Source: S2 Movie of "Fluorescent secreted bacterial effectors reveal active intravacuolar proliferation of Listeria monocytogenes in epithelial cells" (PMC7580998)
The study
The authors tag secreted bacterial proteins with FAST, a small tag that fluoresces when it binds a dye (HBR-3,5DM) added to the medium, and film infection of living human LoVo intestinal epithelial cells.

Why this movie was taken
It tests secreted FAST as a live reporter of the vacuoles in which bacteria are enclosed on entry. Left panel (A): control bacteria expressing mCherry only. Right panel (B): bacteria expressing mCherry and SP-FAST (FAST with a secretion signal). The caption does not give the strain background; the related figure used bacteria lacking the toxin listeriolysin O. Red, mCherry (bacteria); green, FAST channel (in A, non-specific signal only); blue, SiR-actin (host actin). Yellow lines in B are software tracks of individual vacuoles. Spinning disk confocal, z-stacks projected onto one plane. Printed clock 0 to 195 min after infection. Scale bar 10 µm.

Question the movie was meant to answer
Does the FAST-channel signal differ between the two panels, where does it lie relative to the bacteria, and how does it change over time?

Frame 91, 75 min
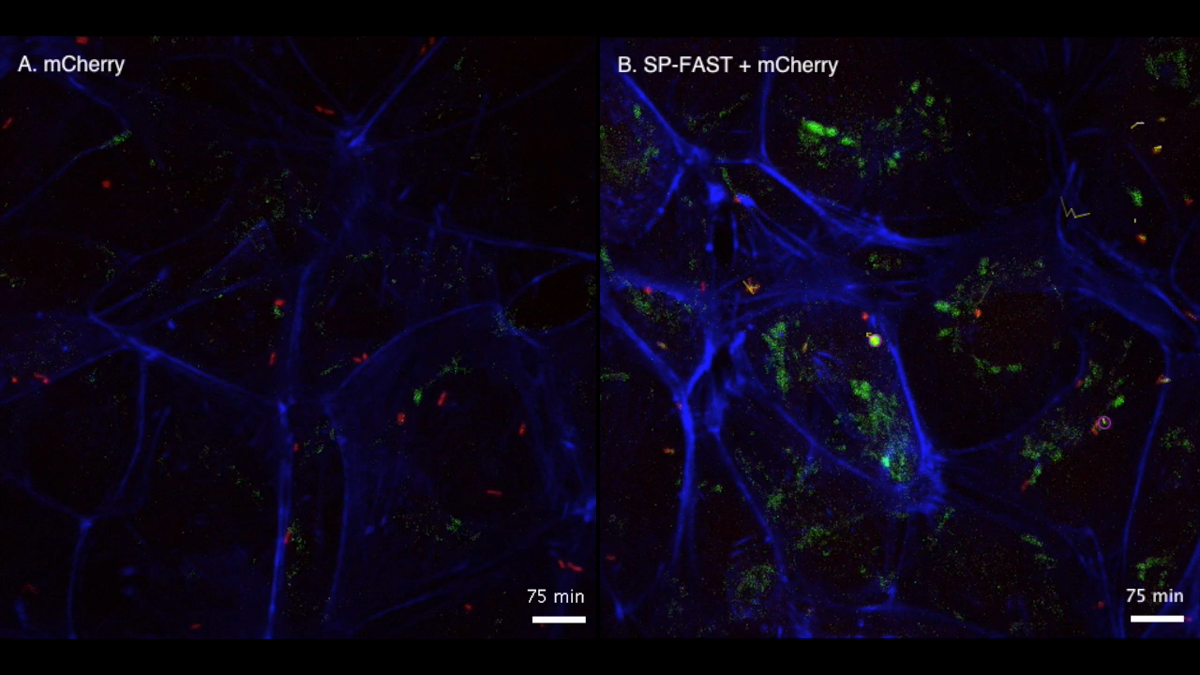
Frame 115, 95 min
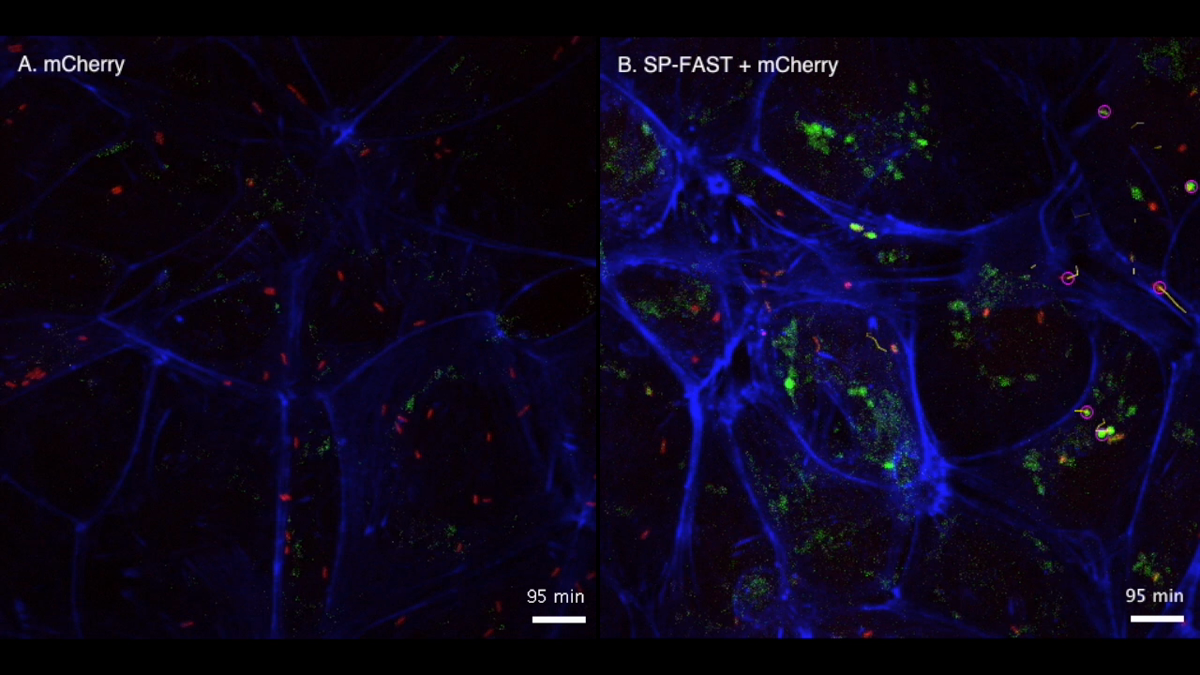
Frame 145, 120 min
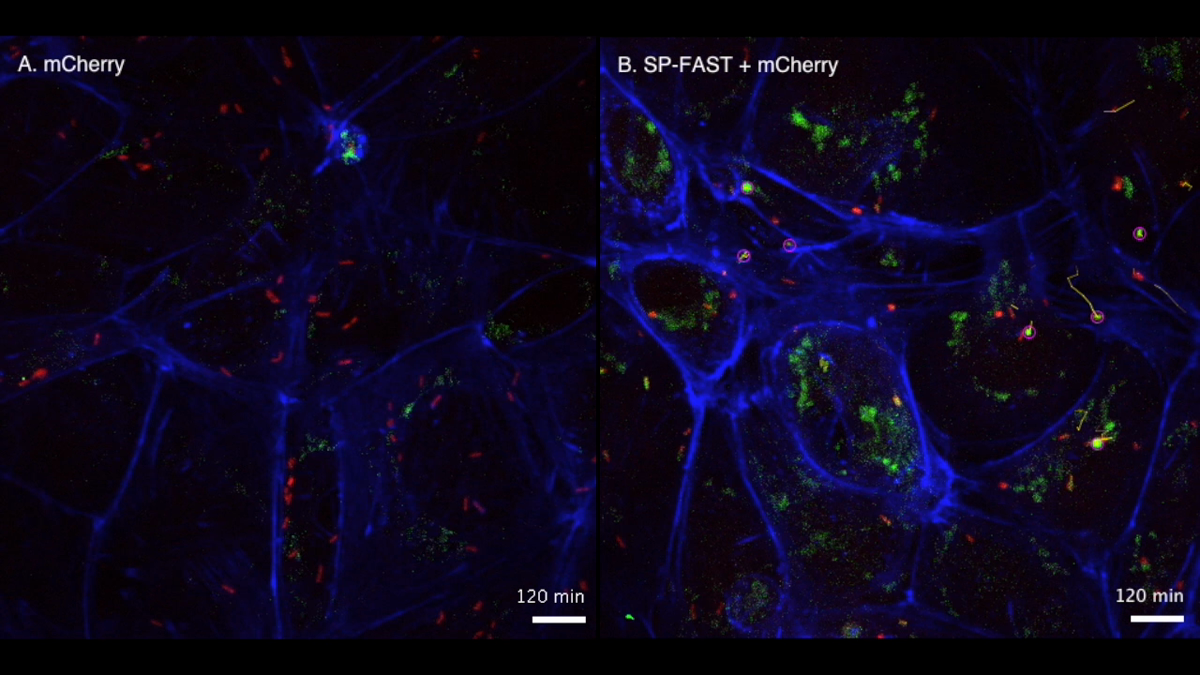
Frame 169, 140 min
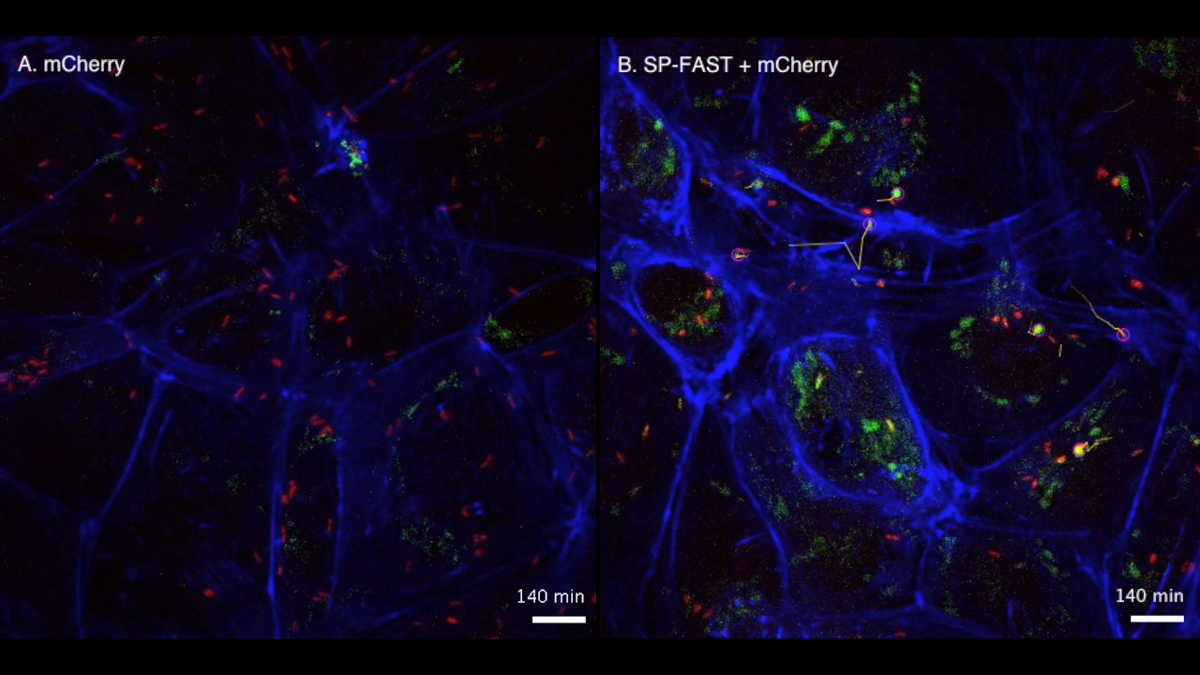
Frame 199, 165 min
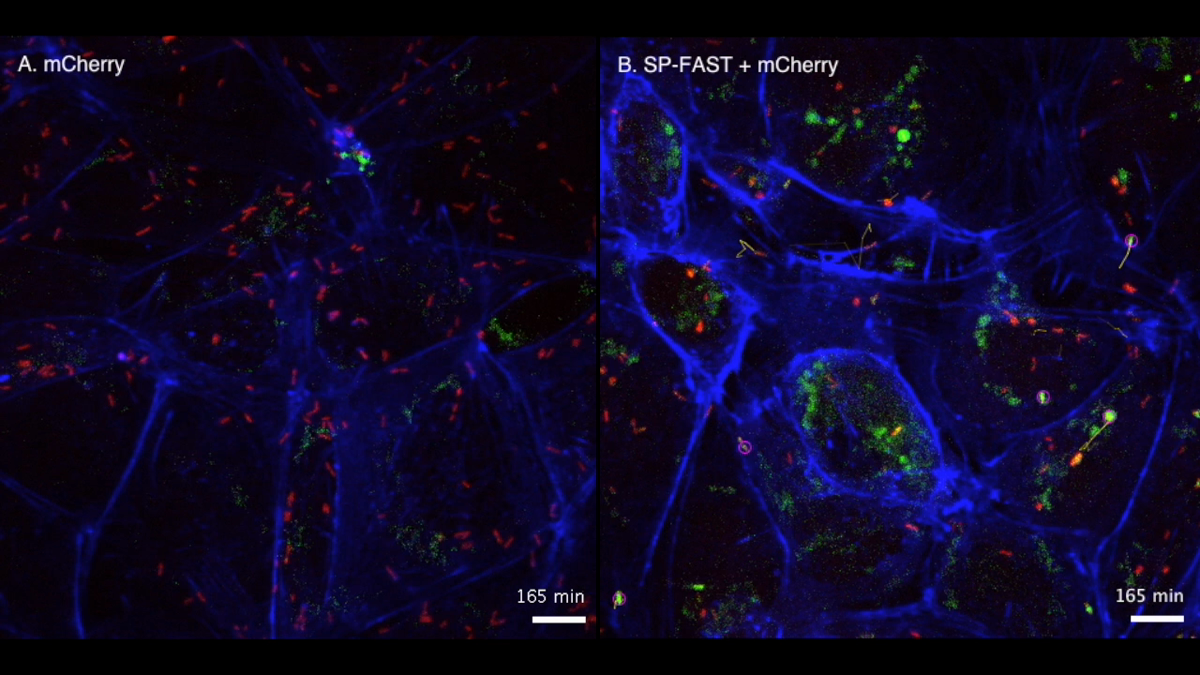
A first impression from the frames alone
A bacterium regains rod-shaped FAST after losing its round pool and keeps it for about an hour. Frames: the round pool falls by 90-95 min with mCherry left at the site. From 105 min a rod-shaped FAST signal matches the bacterium, visible to about 160 min. Inference: simple rupture and dilution does not explain a sustained rod-shaped recovery. Options are tag retained at the cell wall, a tight resealed or autophagic membrane, or tag not yet exported. If tag stays at the surface, FAST positivity alone does not mark a vacuole.

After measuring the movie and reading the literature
After vacuole loss, one bacterium glows rod-shaped again
One Listeria cell (1 of 3 that could be followed) lost the glowing pool of secreted tag around it, then regained a tag signal in its own rod shape over about 30 minutes and kept it for over an hour; why it did so was not tested.

The cause of this event could not be tested here: no broth control, non-secreted tag, impermeant dye or membrane marker is shown for this strain. What is seen is one bacterium, and only 1 of 3 followed pool losses behaved this way.

That one event is real. In panel B a bacterium sits in a round, display-saturated FAST pool from 55 to 85 min. By 95 min the pool is gone and a rod remains with a FAST/mCherry ratio of 0.53, the same as at 50 min before the pool appeared. Over 30 min the ratio climbs to 0.92 while mCherry rises about 20%, and it fluctuates between 0.62 and 1.0 to 170 min. The green outline follows the red rod within about 4 degrees at 105-125 min. No other red object is near during most of the rise. Crosstalk cannot explain it: bacteria without the tag have a ratio near 0.17. After 125 min non-specific granules lie behind the rod, so later values are weaker.

A single rupture followed by dilution does not describe the whole trace, but nothing here contradicts rupture. The drop reports loss of diffusible tag; what returns has the shape of the bacterium. Rods in panel B commonly exceed panel A, so some tag is in or on bacteria without an obvious vacuole.

I favour tag not yet shed by the bacterium, possibly raised by the hlyA promoter. The strain described with both mCherry and SP-FAST uses that promoter; that S2 uses it is inference. The promoter rises between 1 and 3 h in part of the bacteria (S10 Fig), and PMC10478088 followed such a rise in single bacteria.

Several measurements speak against a general induction. Two followed bacteria stayed dim after losing pools. The panel B median does not rise, although extracellular bacteria are mixed in. A second rod in the same cell brightened at 95-125 min but had been bright before a dip. LLO-FAST rods in S4 stayed dim after rupture (few rods). A resealed tight membrane is less likely, since no round pool returned in 75 min, but is not excluded.

The paper draws a return to baseline (Fig 3A) and I found no mention of recovery. Its tracker dropped this bacterium at 90 min, so no effect on its lifetime estimate is shown. New here is one post-loss recovery of rod-shaped tag. The practical point is modest: rod-shaped FAST alone should not be taken as proof of a vacuole.

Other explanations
1. Tight resealed or autophagic membrane (about 15%). For: FAST rises again and persists. Against: no new round pool in 75 min, whereas the first became round and saturated within 5 min; the rod keeps moving and turning, though the cell moves too. No membrane marker, so not excluded.
2. Tag held on the wall, without increased synthesis (about 12%). For: rod shape. Against: signal was low just after the drop and then rose. Cannot be told from internal tag at this resolution.
3. Partial leak of the original vacuole (about 8%). For: G/R never falls to the panel A level. Against: the minimum equals the pre-pool 0.54, and round shape does not return.
4. Different bacterium, focus, overlay or noise (about 10%). For: an object at 11 px at 90 min; overlay up to 95 min; granule background after 125 min; noise seen in the second rod. Against: isolation at 110-125 min, maximum projection, FAST rising relative to mCherry.

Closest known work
Nearest: PMC10478088 (opened, passages): live single-bacterium Phly-GFP rising after invasion, kept through divisions, heterogeneous, every 5 min. Differs: macrophages, non-secreted GFP, no vacuole-loss readout.
PMC7580998 (source, opened): hlyA promoter rises from 1 to 3 h in the same cells, bimodal (S10). Differs: eGFP, fixed bacteria, not aligned to rupture.
PMC7020405 (opened, passages): states LLO is expressed continuously during infection. No imaging of a secreted tag.
PMC5708623 (not opened; abstract): vacuolar trapping over days; timing does not fit.
PMC3921577 (not opened; abstract): secreted Listeria proteins fold at the membrane-wall interface.
Left as new: one bacterium in which rod-shaped SP-FAST rises after loss of its pool.

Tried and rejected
Actin as a sign of cytosolic exposure: not usable; the patch on the second rod at 110-115 min is a pre-existing streak, and blue over the focal rod shows compression blocks.
Host-cell haze as independent proof of release: rejected; the patch moves through granules and haze also rises in neighbouring regions.
Second rod as a clean example of induction: withdrawn, because it was bright at 75-90 min before dipping.
Pool-loss list: 10 candidates; events 2 and 5 ended on other red objects and were dropped; event 4 was followed reliably only to 165 min; events 4 and 6 were kept.
Unmixing of S3/S4 used nominal colours and few rods; scale not comparable with S2.
First population script returned nothing; replaced by a check.

